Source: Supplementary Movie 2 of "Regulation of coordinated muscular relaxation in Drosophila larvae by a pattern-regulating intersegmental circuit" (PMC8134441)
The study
The authors examine Canon neurons, a class of segmentally repeated interneurons in the ventral nerve cord of Drosophila larvae, and ask what they do during locomotion. They use calcium imaging, optogenetics, silencing and electron-microscope reconstruction.

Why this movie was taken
It compares Canon neurons with aCC motor neurons (MNs) in the same preparation. The isolated central nervous system of a third-instar larva, with no muscles attached, expresses GCaMP6s in both cell types and produces spontaneous fictive locomotion. There is one panel, anterior to the left. Colour is signal intensity (dark blue low, through red and yellow, to white high); it does not separate the cell types. Authors' arrows appear at the signal onsets they scored: white arrows at aCC dendrites, green arrows at Canon cell bodies. Spinning-disk confocal, 20x objective, two focal planes imaged using a piezo; how they are combined here is not stated. The methods give 6 frames per second for this type of recording; playback speed is not known. No clock or scale bar.

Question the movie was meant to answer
Where and when does calcium change in Canon neurons relative to aCC motor neurons during fictive locomotion?

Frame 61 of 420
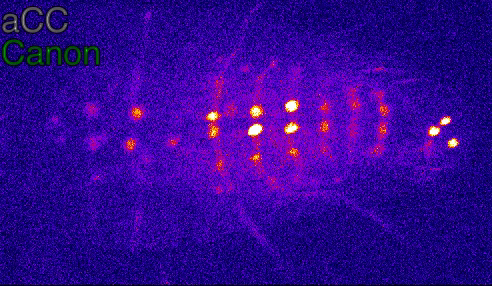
The ventral nerve cord of a fly larva repeats a similar circuit in each segment, and crawling arises when motor activity passes from one segment to the next. In Drosophila larvae, waves travelling from tail to head drive forward crawling and head-to-tail waves drive backward crawling. aCC motor neurons are the output: their dendrites collect premotor input in the neuropil and their axons normally excite a dorsal body-wall muscle. Canon neurons are interneurons whose timing relative to that output is the question. With the muscles gone, no movement-driven sensory feedback reaches the cord, so any wave must be generated centrally. GCaMP6s reports calcium, a slow proxy for firing that outlasts the spikes.

At this moment calcium signal is uneven along the cord. Paired spots flank the midline in successive segments, strongest in three neighbouring mid-cord segments and in a cluster near the tail, and weak in the segments between. Faint oblique processes leaving the cord are probably motor axons in the nerves. No onset is marked, and one frame cannot separate an active wave, decaying calcium or simply higher resting fluorescence or expression. Nor can I securely assign each spot to aCC or Canon; the sequence of changes will be needed.

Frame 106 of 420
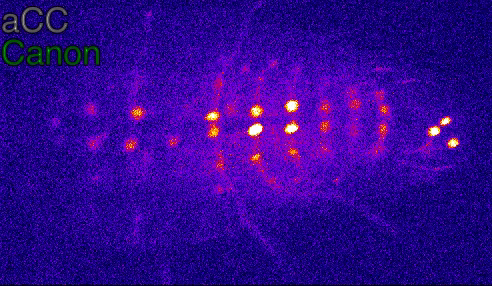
The cord is between waves: no segment switches on or off over these 45 frames, and no onset is marked. The pause seen is brief, because each recorded image is held for six movie frames: the interval holds about eight image steps, or 1.3 s at 6 images per second. That conversion is provisional, since the two focal planes may share this rate. The three bright mid-cord segments, the tail cluster and the dimmer segments all hold nearly the same signal. A short elongation of all the spots together is tissue or focus movement, not activity.

This steadiness makes a passing wave unlikely as the cause of the uneven pattern, since a wave would have shifted from segment to segment. Decaying calcium is less likely too: the dimmer, unsaturated spots do not fade, although the brightest cells are clipped and could hide a small change. The differences are more probably resting ones, set by GCaMP6s expression, baseline calcium or depth. A bright cell is therefore not necessarily an active one, and activity must be judged as a rise above each cell's own baseline. The circuit is probably in a pause between spontaneous bouts, although sparse spikes could be missed.

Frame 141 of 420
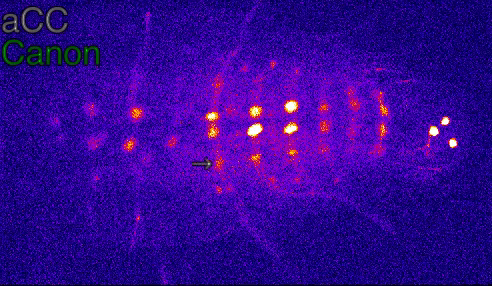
A bout of fictive motor activity is probably starting. The authors mark a first onset at the aCC dendrites on one side of the most anterior of the three bright mid-cord segments. GCaMP6s signal there is hardly above its frame-to-frame flicker, so the onset rests on their scoring more than on an obvious rise. If it is real, premotor interneurons have begun to excite this motor neuron, and calcium is entering the dendrites where that input arrives.

The mark also helps with identity: this lateral spot is aCC dendrite, so similarly placed spots in neighbouring segments are probably aCC dendrites too. The bright cells beside the midline remain unassigned, and they hold their baseline, as does the tail cluster.

More posterior segments show no preceding rise, which weakens the idea of a wave arriving from the tail and hints at a head-to-tail, backward-type wave. One segment cannot establish direction, and no Canon onset is marked yet.

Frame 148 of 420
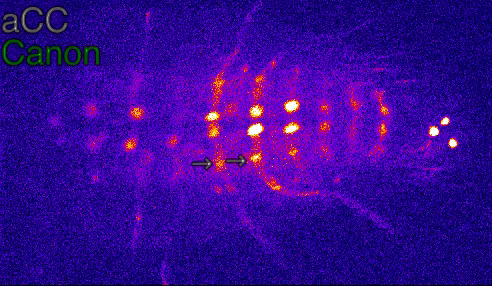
The fictive motor wave now moves head to tail: aCC motor neurons one segment behind the first have joined in. The authors mark this second onset, and here GCaMP6s rises clearly in the dendrites and along the process curving out toward the nerve, probably the aCC axon. Calcium there suggests the motor neuron is firing, not merely receiving input.

Dendritic regions on the opposite side of the same two segments also brighten, the more anterior one first, so left and right are recruited together, as in a peristaltic wave. The third segment is still near baseline. This strengthens the earlier hint of a backward-type wave, arising without sensory feedback.

The bright midline cells line up with the active processes and are probably aCC cell bodies. They look steady, but their saturated signal could hide a rise. No Canon onset is marked, so aCC activity leads so far in the scored cells.

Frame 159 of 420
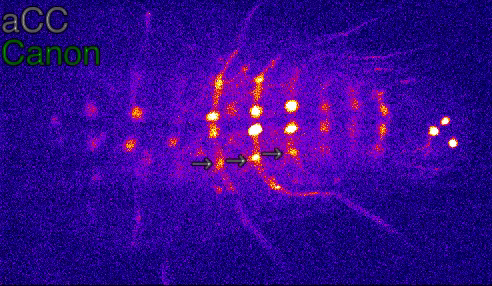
The backward-type wave has reached a third segment: the aCC motor neuron behind the first two now receives enough premotor drive for the authors to mark its dendritic onset. GCaMP6s rises there only modestly, mainly in the later part of the interval, while the marked dendrites of the next three segments toward the tail stay at baseline. Three marked onsets in anterior-to-posterior order make head-to-tail propagation much more secure than two did.

The first two segments are still gaining calcium on both sides as the third joins, so recruitment of one motor pool does not end activity in the pool ahead. Overlapping bursts would do this, though slow calcium clearance and GCaMP6s decay would also stretch brief bursts into this pattern.

Fine processes beside the posterior cord brighten on the opposite side, but those on the scored side do not, and a nerve far anterior begins to dim. The brightening nerves probably carry axons tailward from active segments; a change of focus may also contribute, so I would not read every newly visible axon as firing. No Canon onset is marked, so Canon cells are either recruited later or not yet detectably active.

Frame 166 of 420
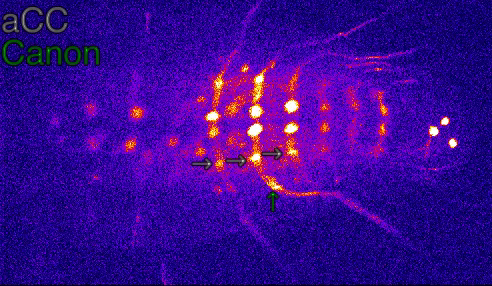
Canon activity now joins the backward-type wave, trailing the motor output. The authors mark their first Canon onset at a lateral cell body beside the curving process, where GCaMP6s rises late in the interval. This means I was wrong to treat that whole structure as aCC axon: a Canon soma lies along or over it, so its earlier signal may have been mixed.

This mark comes 21 frames after the second aCC onset and 7 after the third. With each recorded image held for six movie frames, that is about 0.6 s and 0.2 s at 6 images per second, uncertain by about one image. The soma's segment is uncertain, so the same-segment delay is too. Somatic calcium can also lag dendritic calcium.

At the opposite edge, an unmarked compact spot one position farther forward rises at the same time and is probably another Canon soma. Paired small spots just ahead of the first marked aCC segment brighten too, as do diffuse patches between active segments, possibly Canon neurites. Third-segment aCC dendrites strengthen on both sides while segments behind stay near baseline. Late recruitment would suit a role after motor excitation rather than in starting it, but one onset cannot show this.

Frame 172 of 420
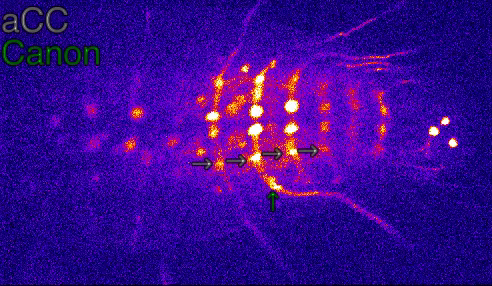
The backward-type wave has probably moved on to a fourth segment, where premotor input now appears to reach the aCC motor neuron. The authors mark its dendritic onset, but GCaMP6s rises only slightly there. This segment was dim at rest, so the small signal need not mean weak drive. The segments behind stay near baseline.

Third-segment aCC dendrites strengthen further on both sides, so calcium is still building there as the next segment starts. The first two segments remain bright, consistent with overlapping bursts or slow calcium clearance. The marked aCC onsets are about 4, 14 and 13 frames apart, or one to two recorded images each, which is too coarse to tell whether the wave changes speed.

The scored Canon soma brightens further, so its rise was not flicker. Compact spots along the opposite edge also strengthen, one of them level with it, so Canon recruitment is probably bilateral. The scored onset falls between the third and fourth aCC onsets: Canon activity trails the wavefront but precedes motor recruitment farther back. No second Canon onset is marked, so whether Canon cells form their own wave remains open.

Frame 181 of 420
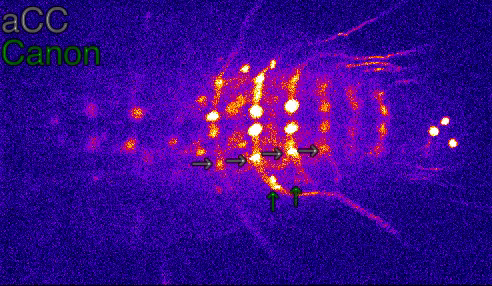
Canon neurons now appear to be recruited in sequence, forming their own head-to-tail wave behind the motor wave. The authors mark a second Canon onset at a lateral soma about one segment behind the first. GCaMP6s is barely raised there yet, in a faint patch beside the third-segment aCC dendrites, while the first Canon soma stays bright. The spot opposite the first soma climbs strongly, which supports its being the partner Canon cell.

The two Canon onsets are 15 frames apart. If these somata belong to segments two and three, Canon trails same-segment aCC by 21 and then 22 frames, about 0.6 s each at 6 images per second with every image held for six frames. The similar lags suggest that Canon activity is coupled to the wave, though they do not show what drives it.

Fourth-segment aCC dendrites strengthen and a faint curving process appears beside them, supporting the earlier tentative onset. Nerve processes elsewhere shift in visibility too, so focus may contribute. The fifth segment has no marked onset: Canon follows local motor recruitment but still precedes the motor neurons farther back.

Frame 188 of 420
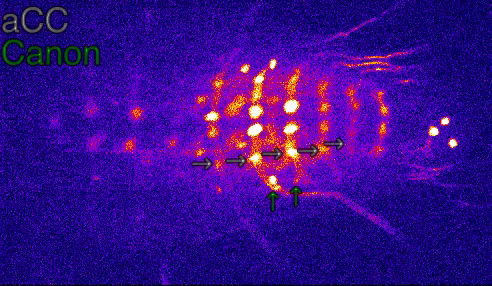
The backward-type wave has reached a fifth segment, where the authors mark aCC onset. The rise at the marked dendrites is small, but dendrites on the opposite side of that segment brighten clearly, which makes bilateral recruitment believable. Sixth-segment dendrites also lift slightly above rest on both sides in the last image, though no onset is marked there. The aCC onsets are now about 4, 14, 13 and 16 frames apart. After the first close pair the steps are nearly even, so the wave shows no clear slowing toward the tail.

Behind the front, motor output is probably subsiding. GCaMP6s falls in the first segment's dendrites and along the second segment's curving process and nerve, while nerves beside the posterior cord keep brightening, so a simple loss of focus is an unlikely cause. The first Canon soma stays bright while the process around it dims, supporting separate Canon and aCC sources. Canon activity thus seems to outlast local motor firing, though slower somatic calcium clearance could do the same. The second Canon soma remains faint, and no third onset is marked.

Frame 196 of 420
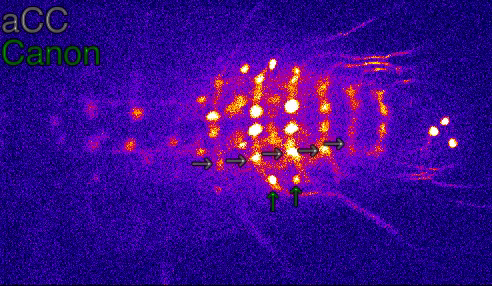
The second Canon neuron is now clearly active, which makes the trailing Canon wave much more convincing. Its soma, only a faint patch when marked 15 frames ago, has become a compact bright spot as GCaMP6s climbs, while the first Canon soma stays high. A similar compact spot emerges at the lateral edge of the third segment on the opposite side. It is probably the partner Canon soma, adding to the evidence that Canon neurons, like aCC, are recruited bilaterally.

Fourth-segment aCC dendrites also brighten strongly, and the process leaving them becomes clearer, so that motor neuron is probably firing. The tentative onset scored there earlier now looks sound. Calcium in the fifth segment rises modestly, mostly on the opposite side. Sixth-segment dendrites stay slightly above their resting level, climbing on the opposite side, so the front is probably arriving there although no onset is marked.

Canon calcium in the third segment is therefore building while aCC calcium grows farther back. The gradual rise could reflect sustained Canon firing, or simply calcium accumulating slowly in the soma.

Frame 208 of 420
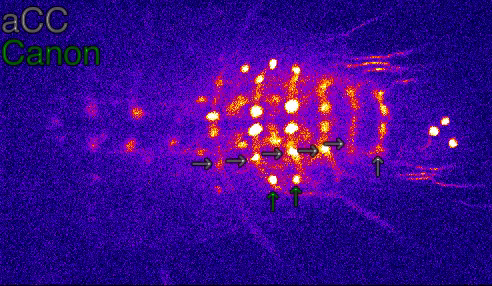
The backward-type wave has reached the sixth segment, the last before the tail cluster. The authors mark aCC onset there about 9 frames after the fifth, and GCaMP6s then rises modestly in the marked dendrites, adding to the slight lift seen before the mark. This step is shorter than the 13–16 frames of the three before it, so the wave is not slowing as it nears the tail. The fifth segment gains only a little signal.

Behind the front, the second Canon soma nears the top of the display range and its probable opposite-side partner brightens too, while the first stays high. Diffuse signal is also strong between segments two to four, possibly from Canon neurites. Meanwhile the process beside the first Canon soma dims further, so Canon calcium there outlasts the local motor signal.

A fourth-segment Canon onset should have followed aCC by now if the earlier 21–22-frame lag held. None is marked: recruitment may be slower or absent there, or the cell may be poorly labelled or out of focus.

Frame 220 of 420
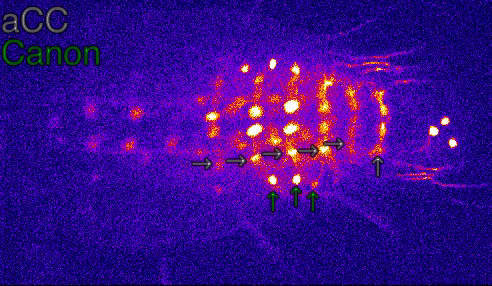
A third Canon neuron joins the trailing wave, so recruitment behind the fourth aCC segment was slow rather than absent. The authors mark its onset almost at once, and GCaMP6s then rises in a small lateral soma that had hardly been visible, still far dimmer than its two anterior neighbours. If it belongs to segment four, Canon trails aCC there by about 37 frames (about 1 s at 6 images per second, six frames per image), against 21 and 22 farther forward. Canon activity is thus probably not a fixed-delay copy of local motor output, although a weakly labelled soma could be scored late.

Motor output is subsiding behind the front: second-segment aCC dendrites dim on both sides, third-segment dendrites begin to fade, and the fourth segment's outgoing process weakens. On the opposite side, fourth- and fifth-segment dendrites strengthen, so posterior motor neurons are still active there. The first two Canon somata stay bright, again outlasting the local aCC signal.

Far ahead of the marked segments, probably in the thorax, one pair of midline cells and a nerve have dimmed below their starting level. Quieter anterior motor neurons could explain this, but so could focus.

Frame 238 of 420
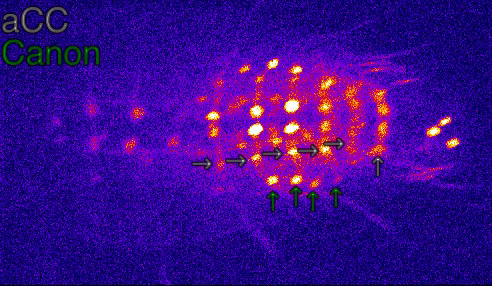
The Canon wave advances another segment while the motor wave has no new marked segment to recruit. The authors mark a fourth Canon onset at the end of the interval, at a very faint lateral soma behind the third. GCaMP6s is barely above background there, and a similar trace was already visible before the mark, so its timing is uncertain. If the soma belongs to segment five, Canon trails aCC by about 50 frames (about 1.4 s at 6 images per second, six frames per image), after lags of about 21, 22 and 37. Canon recruitment thus probably travels more slowly than aCC recruitment, rather than copying it at a fixed delay, although later scoring of weak posterior cells could exaggerate this.

The third Canon soma strengthens, which supports its earlier onset. Fifth- and sixth-segment aCC dendrites remain active and the tail cluster shows no rise. All spots, including the tail cells, smear together late on, so I would not read the apparent dimming of Canon somata and nerve axons as falling calcium.

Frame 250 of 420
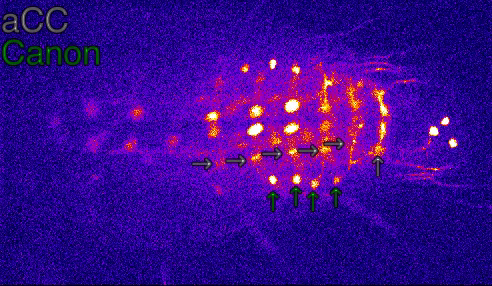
The Canon wave consolidates at its rear: the fourth Canon neuron, doubtful when marked, is now credibly active. GCaMP6s strengthens in its soma until it stands out as a compact spot, and the third soma brightens too, while the first two stay high. All four scored Canon cells therefore hold raised calcium together, although they started one after another. Long overlapping activity would produce this, but so would slow somatic calcium clearance.

The posterior motor neurons are still loaded with calcium as Canon joins them. Sixth-segment aCC signal looks stronger, and fine processes appear in the fourth to sixth segments, but the tail cells sharpen simultaneously, so refocusing explains much of this and may exaggerate the Canon gain. First-segment aCC dendrites remain dim. No new onset is marked, and no clear partner of the fourth Canon soma appears on the opposite side, so bilateral recruitment is unconfirmed this far back.

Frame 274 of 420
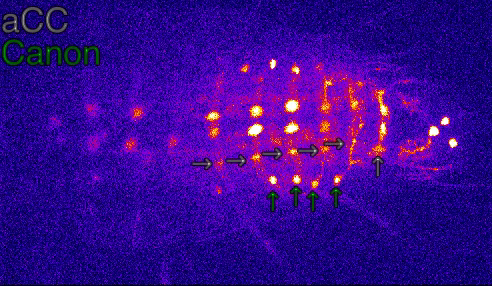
The motor wave has probably run past the sixth segment to the tail end of the cord. A curving process joined to one tail-cluster cell, only a trace before, brightens steadily and its end spreads into a small arbor. A fainter patch then appears at a similar level on the opposite side. GCaMP6s rises here while the nearby nerve processes fade, so refocusing alone is an unlikely cause. The tail cells themselves are saturated and could hide a rise. They may be terminal motor neurons, but their identity is uncertain and no onset is marked.

Farther forward, motor output is subsiding: fourth-segment aCC dendrites dim on both sides, fifth-segment dendrites weaken on the opposite side, and the sixth segment's marked dendrites begin to fade. The fourth Canon soma moves the other way, becoming brighter than the third, so its earlier gain was real calcium entry. Canon calcium is therefore still building as local aCC calcium falls, which supports late, prolonged Canon activity, although slow somatic calcium clearance could contribute.

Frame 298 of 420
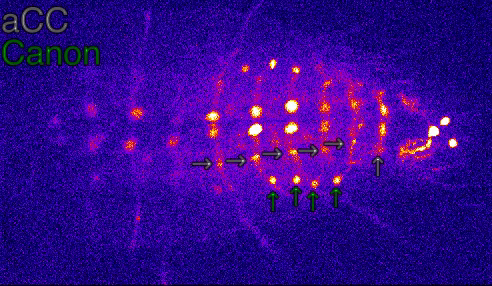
The backward-type wave is now concentrated at the tail end of the cord, where the terminal neuron's calcium keeps building while the motor segments ahead of it quieten. GCaMP6s strengthens steadily along the curving process and its small arbor, and the patch on the opposite side becomes clearer, which supports my reading of bilateral recruitment beyond the sixth segment. Meanwhile the sixth segment's aCC dendrites and midline cells dim, and fifth-segment dendrites weaken on the opposite side. Opposite changes in neighbouring structures are hard to blame on focus alone.

Canon calcium has probably passed its peak: the first three somata dim slightly, as does one opposite-side soma, while the fourth stays about as bright. All four remain well above their starting level, so Canon activity or slowly clearing calcium outlasts the local motor peak.

First-segment aCC dendrites and anterior nerves become more visible. This could be renewed motor activity, but no onset is marked and refocusing could reveal them too.

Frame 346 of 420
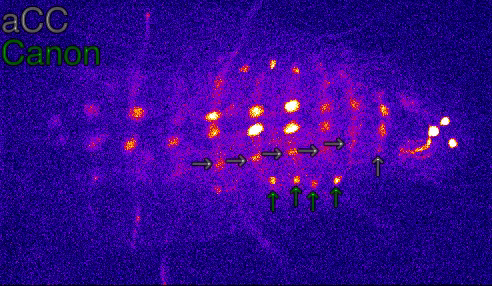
The bout is winding down: the motor wave has left the tail end and no segment behind it is being recruited. GCaMP6s fades gradually in the fourth- to sixth-segment aCC dendrites on both sides, and the terminal neuron's process and arbor now dim too, along with the patch opposite. That late rise and fall fits a transient last step of the wave. Some fading at the end comes with blur, but the decline began earlier, while fine processes were still sharp.

Canon calcium declines more slowly. The first three somata dim, the third most, while the fourth, recruited last, stays slightly brightest. The first soma is still raised about 180 frames after its onset, roughly 5 s at 6 images per second with each image held for six frames. GCaMP6s is slow, and a strongly loaded soma may take seconds to clear, so this tail does not require prolonged firing, although it does not exclude it.

First-segment aCC dendrites on the opposite side look slightly stronger, and the far anterior midline cells regain the signal they lost during the wave. This could be renewed anterior drive, but no onset is marked and focus could contribute.

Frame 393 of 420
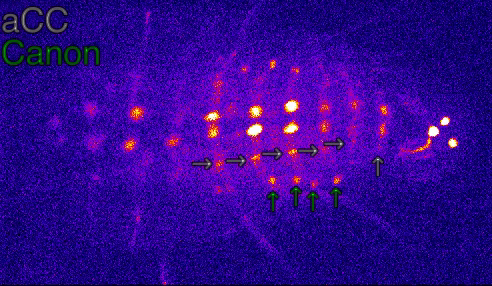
The cord is returning to rest: no segment is newly recruited, and calcium is clearing from both Canon and motor neurons. All four scored Canon somata dim gradually, as do the probable partners opposite. The third is now faint, while the fourth loses its lead and roughly matches the first two. Some nerve axons stay visible or sharpen meanwhile, so defocus alone is an unlikely cause.

Canon decline does not simply repeat recruitment order, since the third soma fades before the first two, though it was always weaker. The first is still visible about 227 frames after onset, roughly 6 s at 6 images per second with each image held for six frames. This slow, smooth fall looks more like calcium clearance after activity has weakened than firing at full strength, but GCaMP6s cannot exclude low-rate firing.

The terminal neuron's arbor fades while its main process remains clear, so its calcium has not fully recovered. Sixth-segment aCC dendrites fall below their pre-wave level on both sides, perhaps a quiet period after the burst, though focus drift could do this. First-segment aCC dendrites do not strengthen further, which weakens my suggestion of renewed anterior drive.

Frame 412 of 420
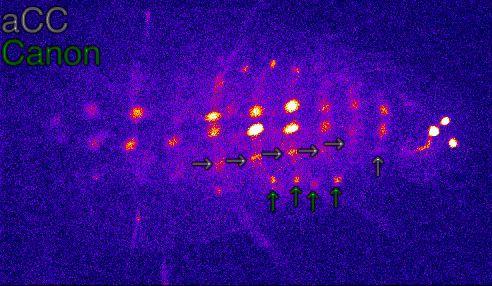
The cord keeps settling toward rest, and neither cell type is recruited again. The clearest change is in the terminal neuron: its arbor and the far end of its curving process lose GCaMP6s signal, while the stretch nearest the soma persists. Thin branches clear calcium faster because they have more membrane per volume, though they may simply reach background first. The process was still fading when focus recovered from a brief whole-cord smear, so blur alone does not explain it.

The four scored Canon somata change little, and their dips during the smear are not activity. The first is still visible about 246 frames after onset, roughly 7 s at 6 images per second with each image held for six frames. Such a slow tail fits lingering somatic calcium, with weak firing not excluded.

First-segment aCC dendrites dim slightly, further weakening the idea of renewed anterior drive. Over this bout, Canon calcium rose after aCC calcium, in the same head-to-tail order with apparently growing lags. That fits a role following motor excitation, but timing alone cannot show what Canon neurons do.

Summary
In the fly larval nerve cord, segmental circuits excite aCC motor neurons one segment after another. With no muscles attached, this cord produced the pattern without movement feedback. The opening title says normal speed, and each recorded image is held for six movie frames; times below assume 6 images per second and would double if the two focal planes share that rate. No segment clearly changed before frame 141, so the uneven brightness at rest probably reflects expression, resting calcium or depth. One backward-type, head-to-tail wave then ran through six marked aCC segments, with dendritic onsets at frames 141, 145, 159, 172, 188 and 197 (about 1.6 s overall). Dendrites on both sides brightened. Four Canon cell bodies followed in the same direction at frames 166, 181, 209 and 238 (about 2 s overall). Calcium stayed high in Canon cell bodies as the anterior motor segments faded. A terminal neuron rose between about frames 250 and 298, after the last marked aCC segment. Motor signal then subsided, and Canon calcium declined slowly, remaining weakly visible at frame 412.

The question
The movie partly answers it. The order is clear: Canon calcium travels head to tail, as aCC calcium does, but behind it. Frames 141–166 show aCC leading, frames 181–250 show Canon cells joining in sequence, and frame 274 shows all four Canon cell bodies bright while anterior aCC dendrites have faded. Matching each Canon cell to its nearest likely segment gives lags of about 21, 22, 37 and 50 frames, growing from about 0.6 to 1.4 s; the times of half-maximal rise also give growing lags. These lags are insecure, because Canon cell bodies sit closer together than the aCC segments, posterior onsets are faint, timing is resolved only to one image, and somatic calcium is compared with dendritic calcium. The authors' movie of an R91C05-Gal4 line also shows Canon cells rising head to tail in two bouts. Here, one backward-type bout says nothing about forward waves or causation; a review reports that Canon neurons are active specifically in backward crawling and take part in muscle relaxation (PMC10499525).

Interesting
An unmarked lateral spot opposite the scored Canon cells, one position ahead of the first, had reached about half its peak by frame 166, together with the first scored cell. It later faded earlier than its neighbours. Canon recruitment may therefore begin farther forward than scored. I am moderately confident that it is a Canon cell; a Canon-only label and traces from both sides would test this.

Diffuse patches between the anterior segments were bright at frames 166–196 but had largely faded by 274, while Canon cell bodies stayed bright. If the patches are Canon neurites, activity may end well before somatic calcium clears, weakening the case for prolonged firing. The authors' Canon-only control movie with membrane-tethered GCaMP6f shows neurites brightening in sequence head to tail and then fading soon after, which makes this more plausible. Confidence is moderate, since aCC dendrites or focus could contribute and that indicator is faster. Voltage imaging or patch recording from Canon cells would decide.

The terminal neuron's process rose after the sixth aCC segment, without a clear matching Canon rise. The wave may end in tail circuits that Canon neurons do not follow. I am fairly confident of the rise but not of the cell's identity; tracing it and imaging repeated waves in both directions would help.

